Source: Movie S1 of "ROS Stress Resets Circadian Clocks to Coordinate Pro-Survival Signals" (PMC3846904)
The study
The authors use cultured mouse and human cells with light-emitting gene reporters to ask how the circadian clock and cell survival respond to a short pulse of hydrogen peroxide (oxidative stress), and which signalling proteins are involved.

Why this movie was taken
It is the recording before treatment, for comparison with a second movie made after the peroxide pulse. The cells are human osteosarcoma U2OS cells in confluent culture, carrying a destabilised luciferase driven by the mouse Per2 promoter (Per2 is a clock gene). The signal is bioluminescence in pseudo-colour and reports Per2 promoter activity; no colour scale is given. Only a small part of the cells express the reporter, so not every cell is visible. Single panel, LV200 luminescence microscope. The printed clock runs from 00:00 to 002:00:00, read here as days:hours:minutes because the paper states 2 days of pre-treatment recording; 97 frames then means about 30 min per frame. No scale bar.

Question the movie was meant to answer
How does the Per2 reporter signal behave over time in individual untreated cells, and how do the cells compare with one another?

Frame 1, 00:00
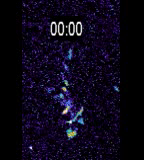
Each human osteosarcoma cell in this confluent sheet can run its own circadian clock. In mammalian cells generally, CLOCK and BMAL1 switch on Per and Cry genes; PER and CRY proteins accumulate over hours, enter the nucleus and shut down their own transcription, then are degraded so that a new cycle starts about every 24 hours. Here the Per2 promoter drives a luciferase that is destroyed quickly, so light should follow recent promoter activity rather than old, stored enzyme. Two undisturbed days could cover roughly two cycles, giving the baseline rhythm and phase relations against which a peroxide pulse can be judged.

At the start, about a dozen cells or small cell groups have detectable reporter output, mostly in a loose band through a sheet whose other cells are present but unseen. Their output is unequal: a few elongated cells and a broad patch, perhaps several touching cells, emit strongly, while neighbours barely rise above the photon noise. Spindle and triangular outlines fit spread, adherent cells. The unequal output could mean different clock phases, but also different reporter copy number or expression capacity. One time point cannot separate these; whether cells rise and fall together will.

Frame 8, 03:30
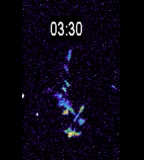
Neighbouring cells are changing their Per2 reporter output in different directions, so the sheet is not simply brightening or dimming as one. The lower cluster gains about a third over 3.5 hours, and an elongated cell along the lower edge of the central group, barely detectable at first, is distinct by 01:30 to 02:00 and stays so. Meanwhile the topmost cell loses roughly a quarter of its output, mostly after 02:00, while the second cell from the top, the faint cell beside the central group and the isolated cell at the far side change little. Such gradual drifts fit changing transcription followed by a short-lived luciferase, probably from clocks at different phases, but 3.5 hours is only about a seventh of a cycle. Background speckle also falls by about a third, mostly within the first hour, so display scaling or detector background may shift absolute brightness; a cell that brightens against that trend is harder to explain that way.

The cells also reshape: the lower cluster spreads sideways, the small cell above the central group stretches, and the bright cell beside the central group becomes more compact. Shape change redistributes light without any promoter change, so the stretched cell's fainter appearance need not mean lower output.

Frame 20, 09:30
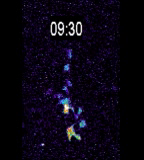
The cells' Per2 reporter outputs keep diverging, which is what clocks at different phases would produce. The elongated cell at the lower edge of the central group climbs steadily from about 04:30 to 07:30 while keeping its shape, so its promoter activity has probably risen; by 08:30 it has drawn up against its compact neighbour, and the two now read as one intense patch. The long spindle cell beside them fades from about 05:30 even as it shortens. Shortening alone should concentrate its light, so this cell is probably losing luciferase faster than it makes it, as expected if PER and CRY are now repressing the promoter.

Farther up, the topmost cell and the small pair weaken, while the second cell, between them, brightens to a high near 07:30. It also becomes rounder, but the light from its whole outline roughly doubles, so rounding cannot be the only cause and its promoter has probably become more active. The isolated cell at the far side does the opposite: visible since 00:00, it sinks to the noise by about 08:00. The lower cluster stays strong while reorganising into a branched shape. No cell has yet shown a full cycle, so non-circadian drift in expression remains possible.

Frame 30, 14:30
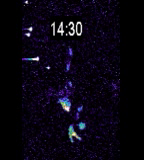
The cells in the lower cluster are parting ways in their Per2 reporter output, which suggests that the branched shape contains at least two cells. The upright arm stays strong until about 11:00, then declines steadily to 14:30 with little change in outline, while the slanting arm and the junction stay bright. Because the luciferase is short-lived, the declining cell is probably making less of it, as expected if PER and CRY are now repressing the promoter after a peak; only a later trough and rebound would show a cycle.

The rounded cell beside this cluster holds nearly steady, which argues against a sheet-wide dimming. The central patch stays intense until 13:30, and its brightest part then shrinks as light spreads into the adjoining region, perhaps because the cells overlap differently. The spindle cell's fading was not continuous: it held or slightly recovered around 11:00 and weakened clearly only by 14:30. The second cell from the top dims while elongating, but the light from its whole outline falls by about half, so spreading cannot account for the loss; its promoter has probably passed its peak.

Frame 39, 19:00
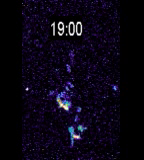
The cells' reporter outputs still run in opposite directions, as clocks at different phases would produce. The isolated cell at the far side of the sheet, visible for the first hours and then lost in the noise from about 08:00, returns: it is barely above noise at 14:30, distinct by about 17:00 and strongest near 18:00. Its Per2 promoter has probably become more active again, perhaps as PER/CRY repression lifts, although it also grows more compact, which concentrates its light. Over the same hours the two uppermost cells weaken, the topmost becoming diffuse by 19:00.

In the lower cluster, the upright cell dims further, mainly after 16:00, while its slanting partner stays intense even as it shortens. That strengthens the case for two cells with separate promoter states. The formerly rounded cell beside them puts out a thin process by 19:00 and dims only slightly, so it is probably spreading or migrating.

The central patch's loss of intensity at 14:30 was temporary: from 15:00 an elongated cell along its edge is strong again. The far cell is so far the only one to have fallen and clearly rebounded, and its signal is close to the noise, so it cannot yet be called a circadian cycle.

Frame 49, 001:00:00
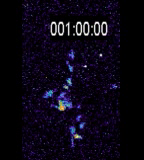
Several upper cells are now coming out of a low phase of Per2 promoter activity together, the clearest rebound so far. The two uppermost cells, weakest near 19:00, strengthen from about 21:30 and are distinct by 24:00. The pair below them and the faint cell beside the central group, low through the middle of the first day, rise over the same hours. PER and CRY have probably been degraded enough for CLOCK-BMAL1 to drive the promoter again. The topmost cell and the pair were also high at the very start, so they are high again about a day later, as a daily rhythm predicts. Their shared timing suggests similar phases, though not coupling between them.

Other cells go the opposite way, so this is not a display change. The formerly rounded cell beside the lower cluster, strong through most of the first day, loses more than half its output between 19:00 and 24:00. The central patch loses its most intense signal after 21:30, partly while becoming more compact, and the slanting lower cell has weakened by 24:00. The spindle proves to be two pieces, perhaps two cells: the upper one nearly fades out, while the lower stays visible and slightly strengthens. The isolated far cell has lost about half its signal since 18:00; so brief a rise weakens the case that lifted repression caused it.

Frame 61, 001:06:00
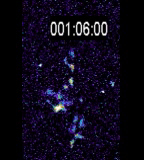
The cells that rebounded at the end of the first day no longer share a course, which weakens my idea that they are in similar phases. The cell beside the central group weakens from about 25:00 to 30:00, the topmost dims until about 28:00, and the small cell just above the central group falls after about 26:30. The second cell from the top does not turn down with them: it sends out a thin process and has gained more output by 30:00. The rises of the topmost cell and of the cell beside the central group lasted only three to five hours, short for the rising half of a 24-hour cycle, so transcriptional noise may contribute.

Background speckle strengthens along with almost every cell at 29:00 to 30:00, so this late brightening is probably partly display scaling. Losses against that trend are firmer: the slanting lower cell and the area adjoining the strongest central cell have both faded, consistent with renewed promoter repression. That central cell, after a low near 26:00 to 27:00, becomes the most intense by 30:00 while spreading sideways, so compaction cannot explain its gain. The thin process that hung below the upright lower cell at 24:00 becomes a separate compact signal, perhaps a cell that had been overlapped, or a cell body moving or rounding up.

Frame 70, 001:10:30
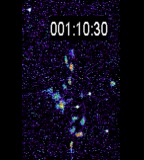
The strongest central cell probably rounded up and then either died, detached or divided, because it loses its light too abruptly for a clock-driven decline. It is intense and extended, with a side process, until 08:00 of the second day; by 08:30 it is a compact, very intense spot beside its bright neighbour, and between 09:00 and 10:00 it loses about two thirds of its signal, leaving a weak remnant. Promoter shutdown with rapid luciferase turnover could contribute, but the neighbour keeps its signal. No separating daughters or debris can be seen to settle it.

The second cell from the top reaches its highest output at about 09:00 to 10:00, some 26 hours after its first high near 07:30 on day one, with a clear low near 19:00 between them. The light from its whole outline follows the same course, so this is the best single-cell rise, fall and rise so far and fits a daily Per2 rhythm, although one interval cannot establish a period. The topmost cell meanwhile weakens, so neighbours remain out of step.

Background speckle also strengthens, so shared brightening must be discounted. The isolated far cell gains well beyond it as it rounds up, whereas the slanting lower cell, weakest around 07:30, gains only modestly more than the background and shortens as it does.

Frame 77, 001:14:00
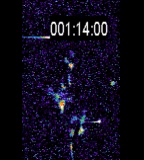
The cell at the base of the central group and the slanting lower cell both sustain strong Per2 reporter output, while two of the upper cells lose theirs, so the sheet still has no common rhythm. The central cell looks most intense by 13:00 while drawing out into a downward taper, but background speckle strengthens by a similar factor, so its output has probably held steady rather than risen.

The slanting cell swings upright toward the formerly rounded cell above it and looks most intense from about 12:00 to 13:30. With its high signal on the first day and its low near 07:30, this makes it a candidate for a roughly daily cycle, although its changing shape and the display scaling blur the size and timing of this second rise.

The third cell from the top is the clearest loser: high until late on the first night, it fades and stretches into a thin line against the brightening background, so its promoter activity has probably fallen, with spreading a lesser part. The topmost cell sinks toward the noise. The second cell stays strong in its body while its process, bright at 10:00 to 10:30, dims. The small cell just above the central group turns upward from about 13:00, and the lowest cell extends a long, thin process, so spreading may account for part of its change.

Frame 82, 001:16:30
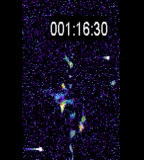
The strongest cells hold their high Per2 reporter output while others decline, so promoter states remain unequal late on the second day. The tapered central cell stays intense for the whole interval, which suggests sustained luciferase synthesis, since stored enzyme of this short-lived kind should fade. The side arm at its top, clearer from about 15:30, may be its own process or a dim neighbour. The formerly slanting cell also stays strong as it moves up against the formerly rounded cell above it, which becomes more compact; contact does not visibly bring their outputs together. The upright cell, its partner in the first-day branched cluster, sits apart from this pair and stays weaker.

The small cell just above the central group brightens faster than the background to a high near 16:00 to 17:00. The second cell from the top, strong until about 15:00, weakens by 16:30 without obvious spreading, so its promoter activity is probably falling after its high near 33:30. The topmost cell sinks into the noise. The stretched third cell breaks into faint remnants by 16:00, and the lowest cell dims from 15:00 while staying thin; low output spread over a long shape could explain both.

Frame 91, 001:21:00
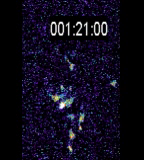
The slanting lower cell is entering a second decline, a hint of a daily rhythm. Its Per2 reporter output holds until about 17:00, then shrinks to a small spot by 21:00, about 19 to 20 hours after its first-day fall, as expected if PER/CRY repression is returning but early for a 24-hour cycle. The formerly rounded cell touching it strengthens instead, mainly from 19:30 to 21:00. Their contact makes it hard to assign light to each cell, and the pair's combined output falls throughout, so some of this gain may be light from the slanting cell.

The upright cell of the first-day cluster, lying apart from them, also rises steadily to 21:00. It was highest near 06:30 on day one and lowest near 29:00, so its return takes about a day and a half and does not fit a simple daily repeat.

The tapered central cell draws in its tail by 19:00 and becomes an intense, compact body; its summed light barely changes, so rounding explains most of its gain. Its side arm strengthens and grows its own upward process, so it is more likely a separate neighbour. The diffuse adjoining area condenses into a stronger patch, while the small cell above dims, which argues against display scaling alone. The lowest cell retracts its long process by 18:00 and becomes more intense as its light concentrates.

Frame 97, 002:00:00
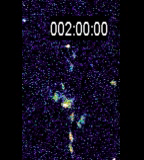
The untreated cells finish the two days still out of step in Per2 reporter output. The formerly rounded cell's late gain has reversed: it dims from about 22:00 while keeping much of its length, so its promoter activity has probably fallen. The slanting cell's remnant beside it does not vanish; it flickers and often appears joined to this cell, so light there may belong to either, which weakens the case for a daily second decline. The upright cell and the lowest cell, clear of that contact, stay strong. A small cell between the upright cell and the central group changes from a faint, spread shape to a compact, stronger one by 24:00, a gain that rounding may partly explain. The intense central cell flattens against its neighbour from about 22:00, so spreading could account for some of its lost peak intensity.

The upper cells take separate courses. The topmost, in the noise since about 15:00, becomes visible again from about 23:00, close to a day after its last high at 24:00 to 25:00, though only three frames show it. The second cell continues to fade from its high near 33:30, and the third remains in the noise. Individual rhythms at unequal phases are therefore plausible in some cells, but most complete at most one cycle here, and motility and photon noise limit what this recording can prove.

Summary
In mammalian cells, CLOCK-BMAL1 drives Per and Cry transcription, and PER-CRY proteins later repress it, giving a cycle of about 24 hours. Here a short-lived luciferase reports Per2 promoter activity in about a dozen visible U2OS cells or small groups.

Their outputs were unequal at 00:00 and diverged. By 14:30 the central and lower cells were strong while the upper cells were weak. The upper cells recovered by 24:00, as the central patch, a slanting lower cell and the rounded cell near it declined. The second cell from the top was high near 07:30, low near 19:00 and high again near 33:30, then faded. The slanting cell was high near 18:00, low near 31:30, high again near 38:30 and small by 45:00, although contact with the formerly rounded cell obscured its end. A very intense central cell compacted at 32:30 and lost about two thirds of its signal between 33:00 and 34:00, too abruptly for clock repression alone, while its neighbour stayed strong. At 48:00 the central, upright and lowest cells were strong and the upper ones faint. The cells moved and changed shape throughout, which also altered their apparent intensity.

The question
Partly answered. Untreated cells vary individually in Per2 reporter output, and no common rise and fall appears. Comparing 07:30, 19:00, 001:09:30 and 002:00:00 shows this best: the strong cells differ, and neighbours change in opposite directions. Some cells behave as daily clocks would. The second cell from the top gives a full peak-to-peak interval of about 26 hours, and the topmost cell and the pair above the central group are high in the first hours, low at mid-day and high again at about 24 to 27 hours. Others do not fit simply: the slanting cell's two highs are about 20 hours apart, and the upright cell needs about a day and a half to return. With at most one full interval per cell, this supports unsynchronised individual rhythms but does not prove them. Longer recordings of mouse fibroblasts show independent cells with periods of 22.5 to 27 hours and very variable amplitude, and warn that short windows can make rhythmic cells look arrhythmic (PMC3315561).

Background speckle falls during the first hour, stays level until about 29:00, then grows by about half to the end. Display gain therefore probably rises on the second day, and shared late brightening is less reliable than opposite changes. Period and phase need tracked, integrated photon counts.

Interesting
Some rises were short for a circadian cycle: the isolated far cell, visible at the start, vanished by 08:00, returned to a high near 18:00, halved by 24:00 and rose again from 28:00. Non-circadian transcription may ride on the rhythm, as reported for other promoters in U2OS cells (PMC4090172). Confidence is low, because photon noise and scaling could mimic it. Raw counts alongside a constitutive luciferase of another colour would test this.

Touching cells kept different outputs: the slanting cell met the formerly rounded cell by about 40:00 and then faded, while the other rose for a few hours before dimming. Contact may couple these clocks weakly or not at all; no coupling was found between fibroblasts (PMC3315561). Confidence is low, since their light may be misassigned and reporter copy number may differ. Membrane-labelled cells, tracked before and after contact, would show whether their phases converge.

The central cell's rounding and sudden loss may be death, detachment or division. I am fairly sure of the loss but not its cause. Brightfield imaging with a nuclear label and a death dye would separate these.

